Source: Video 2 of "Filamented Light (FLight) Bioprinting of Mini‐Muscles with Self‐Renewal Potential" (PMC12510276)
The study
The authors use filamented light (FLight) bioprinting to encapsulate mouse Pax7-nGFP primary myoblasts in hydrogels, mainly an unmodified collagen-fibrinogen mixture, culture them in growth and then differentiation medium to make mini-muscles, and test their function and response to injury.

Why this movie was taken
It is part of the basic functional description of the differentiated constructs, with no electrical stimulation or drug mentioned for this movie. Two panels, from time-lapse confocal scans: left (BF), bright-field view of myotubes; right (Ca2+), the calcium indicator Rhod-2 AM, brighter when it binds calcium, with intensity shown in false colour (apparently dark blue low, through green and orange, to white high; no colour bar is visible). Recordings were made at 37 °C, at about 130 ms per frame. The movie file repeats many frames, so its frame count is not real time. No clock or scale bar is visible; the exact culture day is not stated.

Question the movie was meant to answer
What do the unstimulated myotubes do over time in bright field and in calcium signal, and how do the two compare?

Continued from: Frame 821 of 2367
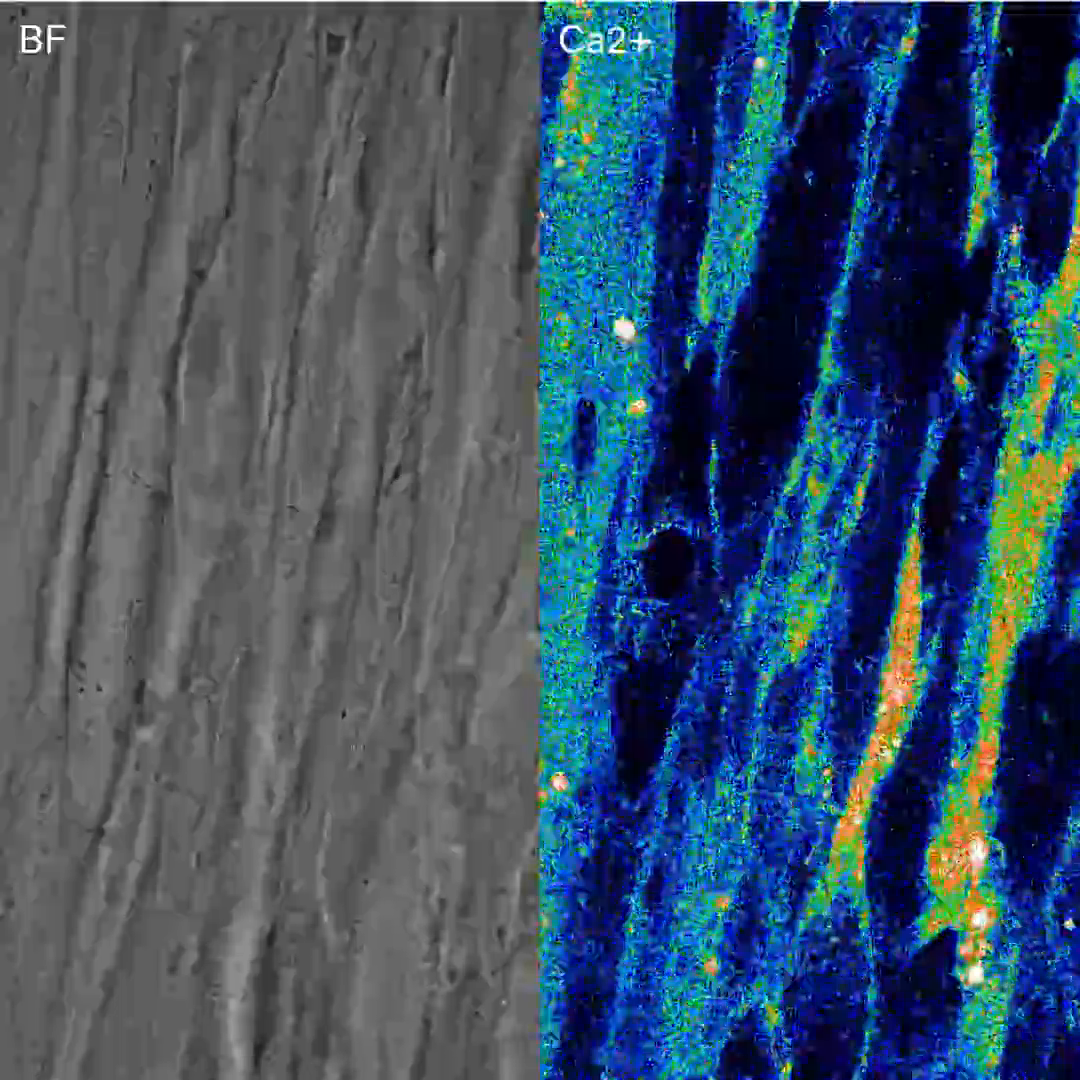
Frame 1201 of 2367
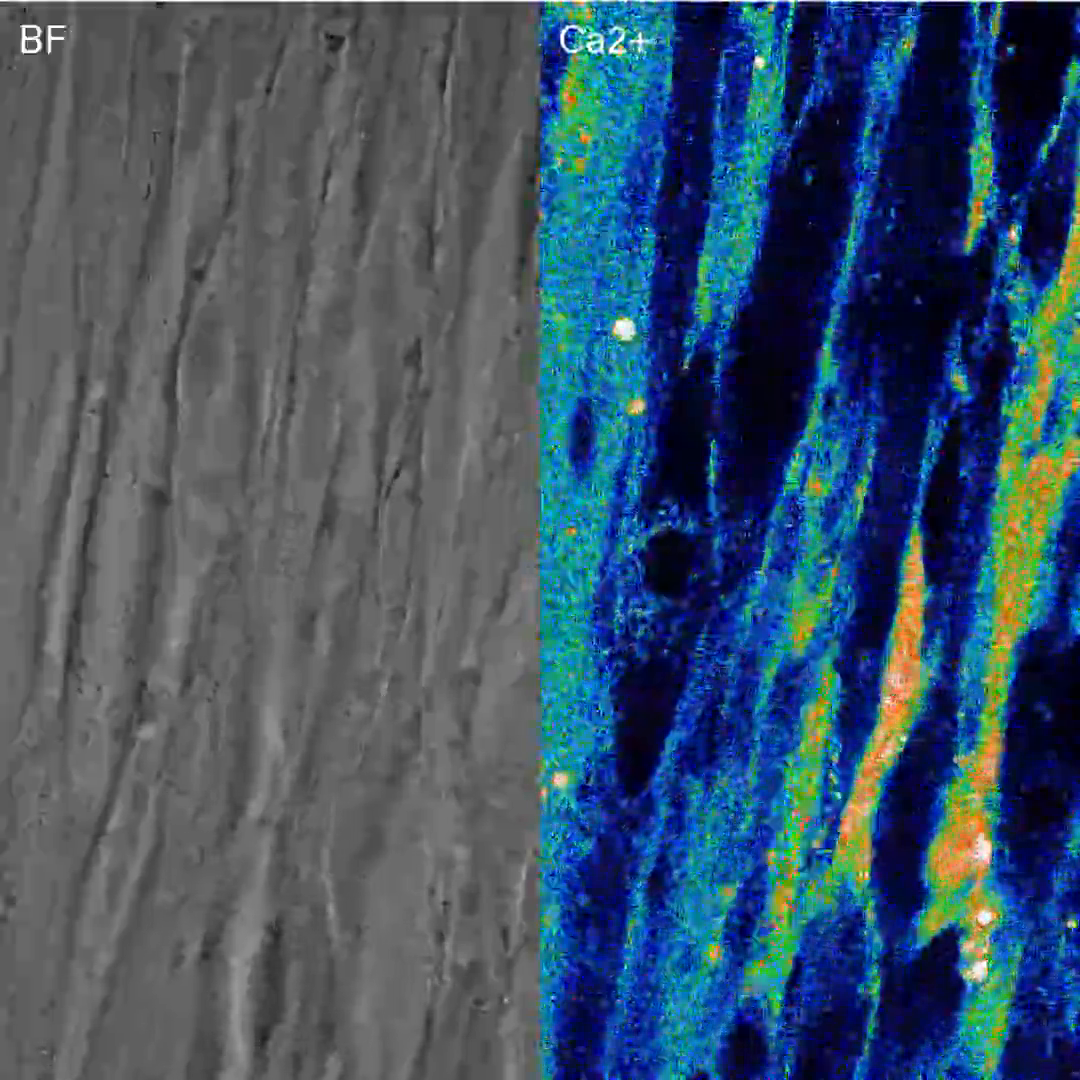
The same slender myotube is caught active again: beside the shorter bright myotube, its lower length is at intermediate-high Rhod-2, after being low in the scans just before. A few scans earlier, the central slender myotube widened, shifted and partly brightened along with a weaker rise in this lower length, then both settled. The rises therefore differ in apparent strength. At about 130 ms per scan, that may only mean a different phase of each transient was sampled, or that movement changed focus, so it does not show that RyR1 releases different amounts of calcium.

Between events the tissue returns to its earlier state. Both bright myotubes stay high, the broad one stays intermediate, and bright-field alignment shows no lasting shortening or detachment. Activity still has not visibly spread to other myotubes, even those moved by the contraction, so mechanical coupling is evident without clear electrical coupling. The trigger probably remains local.

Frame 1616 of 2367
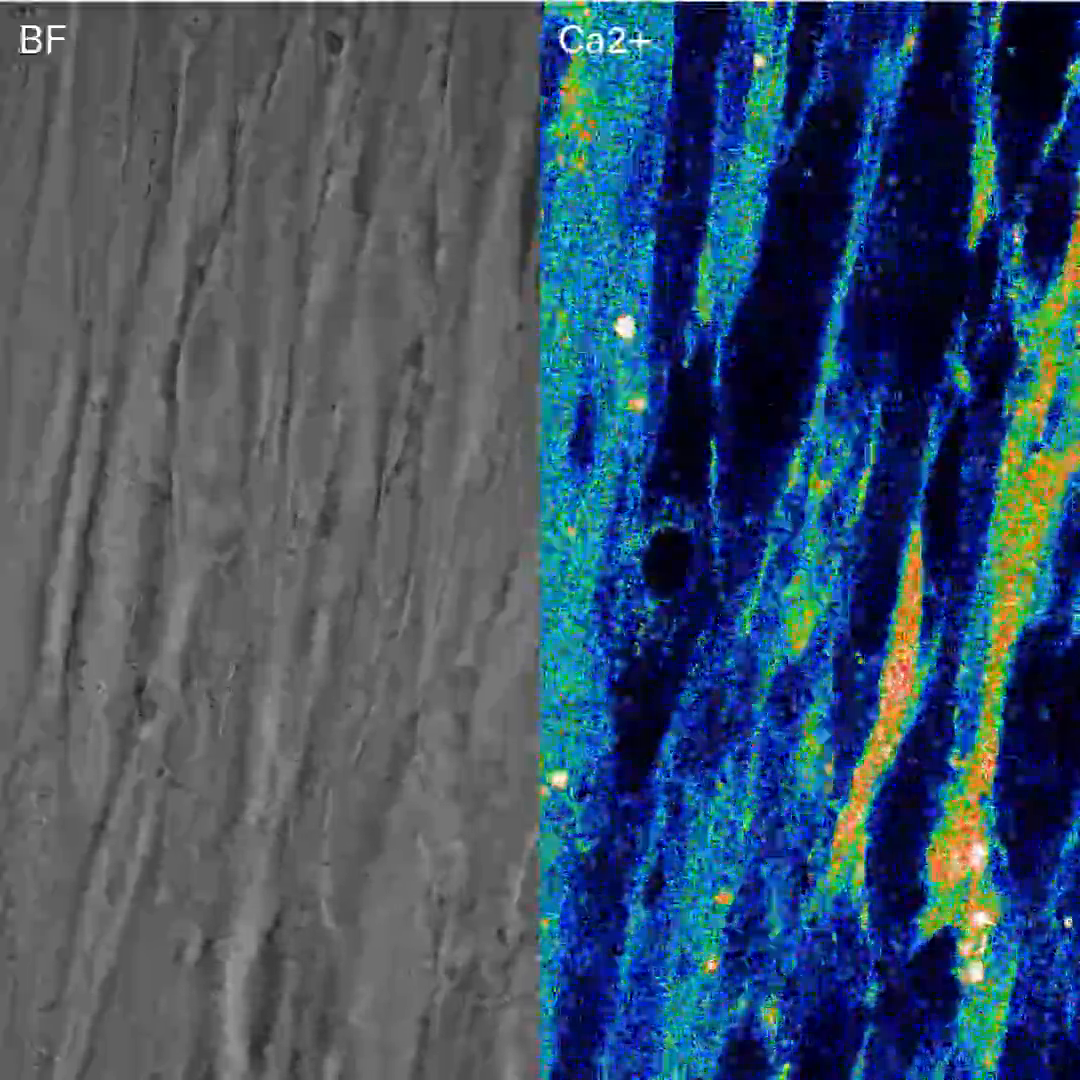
The same slender myotube continues its cycle of activity and recovery, and the current frame catches it recovered: its lower length, intermediate-high in Rhod-2 in the last note, is back at its quiet level. The event just before was split across two scans. In the first, the lower length was raised while the upper length of the central slender myotube was still dim; in the second, the lower length was at a similar, moderate level while the upper length had widened, shifted and brightened. Both were quiet in the next scan. The lower length was probably sampled on either side of its peak, so its modest signal does not indicate smaller RyR1 release. Sampled at the same point of the cycle, events reach similar levels.

The quiet state is unchanged: both bright myotubes stay high, the broad one intermediate, and bright-field alignment is intact. No additional myotube has clearly joined, so the trigger still looks local. About 18 events occur in this stretch at the earlier spacing, with no loss of height and no rise in the resting level, so SERCA is restoring low calcium after each event and the cell shows no sign of fatigue over these cycles.

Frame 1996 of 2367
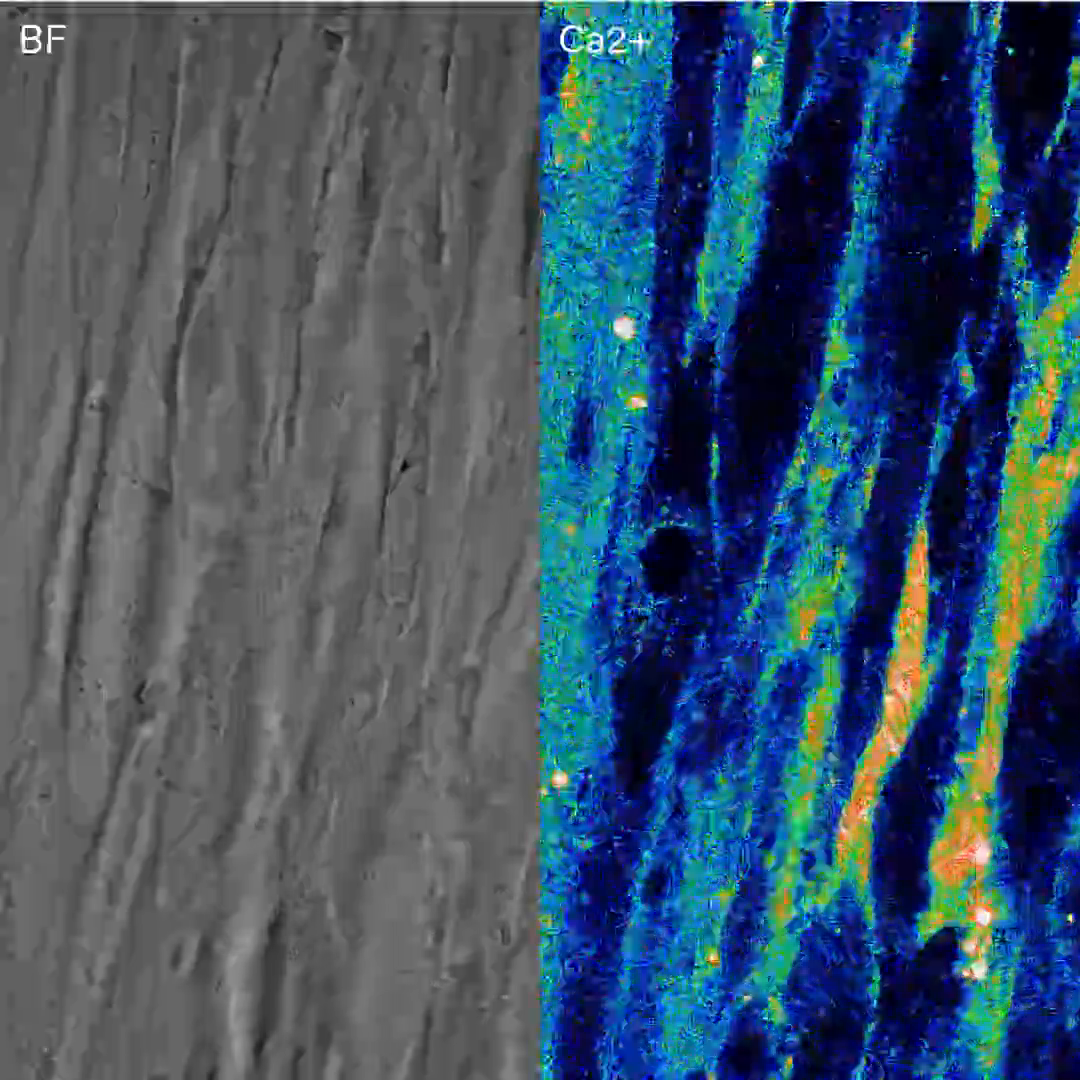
The same slender myotube has fired again. Its lower length was back at low Rhod-2 after one event, then rises in a single step to intermediate-high. The preceding event followed the same order: an abrupt rise, a brief high phase and a return to low within a few frames, then a quiet gap. This repeating sequence fits RyR1 release followed by SERCA reuptake.

Calcium and movement are closely paired. As the lower length brightens, the central slender myotube broadens and brightens too, and the shorter bright myotube is nudged sideways without a comparable change in its own signal; as calcium falls, both move back. That supports excitation-contraction coupling, with the displaced neighbour pulled passively, although focus shifts may add to the brightening. The scans are too slow to show calcium leading force.

The tissue otherwise keeps its earlier state, with steady baselines, preserved alignment and no new active myotubes. The 17 or so events in this stretch keep the earlier rhythm, close to 2.7 per second if scans were continuous at about 130 ms.

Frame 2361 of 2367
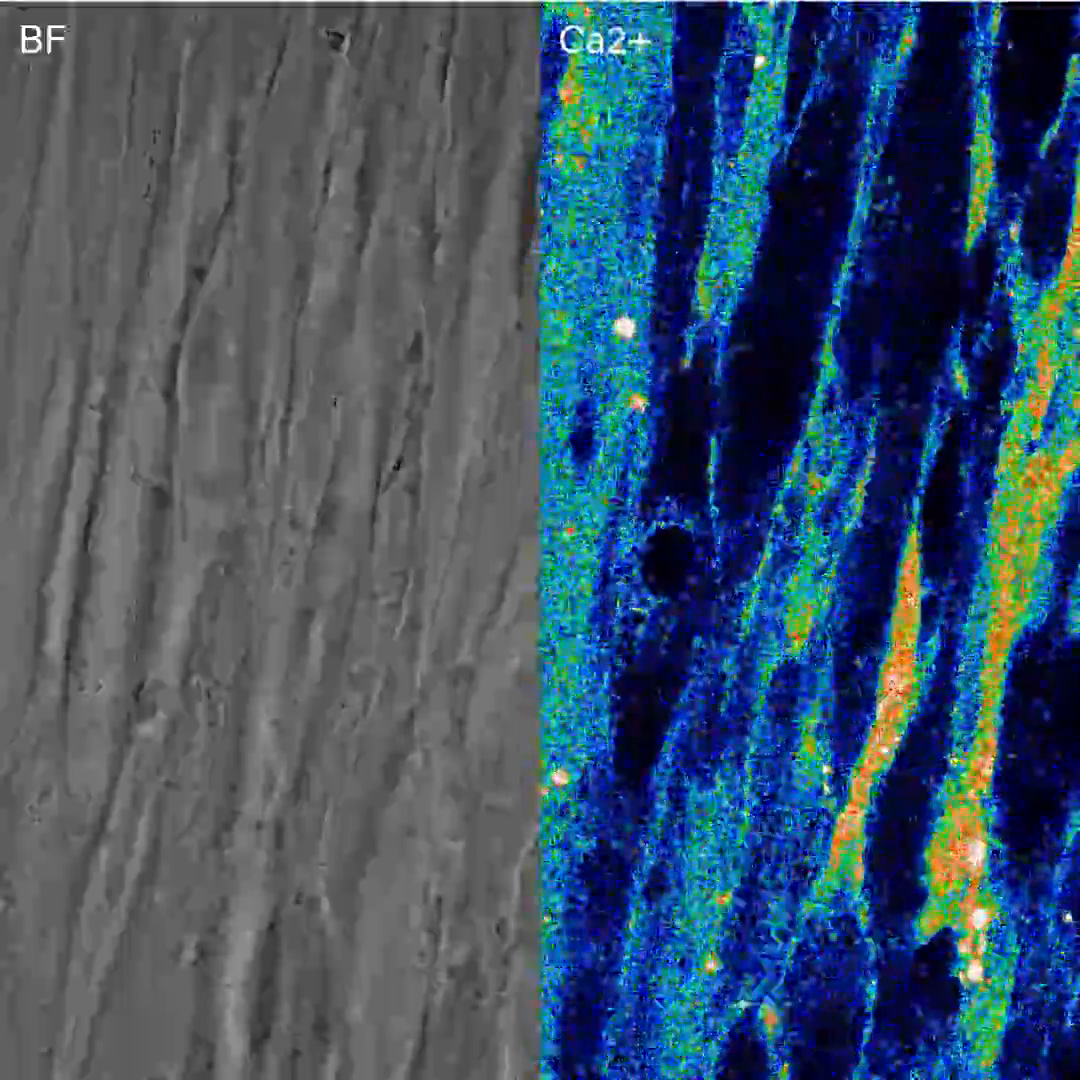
The movie closes with the same slender myotube recovered from another spontaneous event. Its lower length was quiet, rose to intermediate-high Rhod-2 in one scan, was about half-way down in the next, and is now back at its quiet level. A fast rise and slower fall fit sudden RyR1 release followed by SERCA reuptake. The short patch still raised beside the middle of the shorter bright myotube is no lag in clearance: it is present at the same level in every quiet phase, so it probably reflects dye, thickness or focus there.

Compared with the last note, the central slender myotube is narrower and dimmer and the shorter bright myotube has moved back slightly, consistent with relaxation.

Overall, bright field and Rhod-2 agree: small local movements accompany every calcium event in one or two connected or neighbouring cells. The rhythm has run throughout, about 107 events at one per 2.8 scans, or roughly 2.7 per second if scans were continuous at about 130 ms, without clear loss of height. The other myotubes keep steady levels, so their brightness does not show activity. Spontaneous excitation-contraction coupling is well supported, but the trigger and the force remain unmeasured.

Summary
The mini-muscle is a bed of aligned myotubes in which at least one cell excites and contracts rhythmically without applied stimulation. Known muscle physiology supplies the mechanism: depolarisation acts through Cav1.1 to open RyR1, released calcium drives actin–myosin contraction, and SERCA clears it. Frames 1–6 are one held scan. By frame 11 a slender myotube beside the shorter bright one brightens in a single step; across frames 17–26 its lower length dims, the upper length of the central slender myotube brightens and fades, and nearby cells shift and return.

These are samples from a regular train of about 107 events from start to end, one every 22 file frames. Each scan is held for about 8 frames, so events come every 2.8 scans: about 0.36 s, or 2.7 per second, if scans were continuous at about 130 ms. The lower length brightens in place between neighbours that barely change, so calcium release explains it better than movement alone. Peak height, quiet level and alignment are preserved, while two bright myotubes and a broad one keep steady Rhod-2.

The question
Largely answered. Without applied stimulation, one or two myotubes show repeated brief Rhod-2 rises, and bright field shows the surrounding slender cells shifting sideways, away from the broad myotube, with every rise and returning as it falls. Calcium and movement at the same level of the tissue peak within about 30 ms of each other, assuming both channels were scanned together. This supports spontaneous excitation-contraction coupling, but which leads is not resolved, and focus shifts may add to the signal.

The channels are not equivalent: neighbours move without a comparable calcium change, and constantly bright cells are not visibly firing. The upper length often seems to fire one scan after the lower, but the lag grows steadily with position along the scan, and does so equally in bright-field movement. It is therefore probably line-by-line acquisition of a nearly simultaneous event, not slow spread. No scans are replayed, so the persistence is real; the rate depends only on the stated scan time.

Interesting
1. *A rhythmic cell among quiet ones.* The even spacing suggests pacemaker-like intrinsic excitability, as neuron-free rat myotubes also fire spontaneously (PMC5095645). Confidence is high for regularity, low for cause. Uneven apparent strength is mostly sampling phase, since events sampled at the same point of the cycle reach similar levels. Test with faster line scans, voltage dye, tetrodotoxin and nicotinic blockers.

2. *Steadily bright, non-firing myotubes.* These cells could have raised resting calcium, damage, immaturity or simply more dye. I am confident that they are steady, but not why. Test with a ratiometric indicator, a viability dye, and electrical stimulation to see whether they can respond.

3. *Movement passes between cells without obvious calcium spread.* The shorter bright myotube is nudged at each event while its own peak signal hardly changes, suggesting mechanical linkage through gel or adhesions with little electrical coupling. Confidence is moderate, since a weak response could hide in its high signal, and cultured myotubes can be electrically coupled (PMC5095645). Test by blocking contraction with a myosin inhibitor while imaging calcium, and by dye transfer or paired recording.

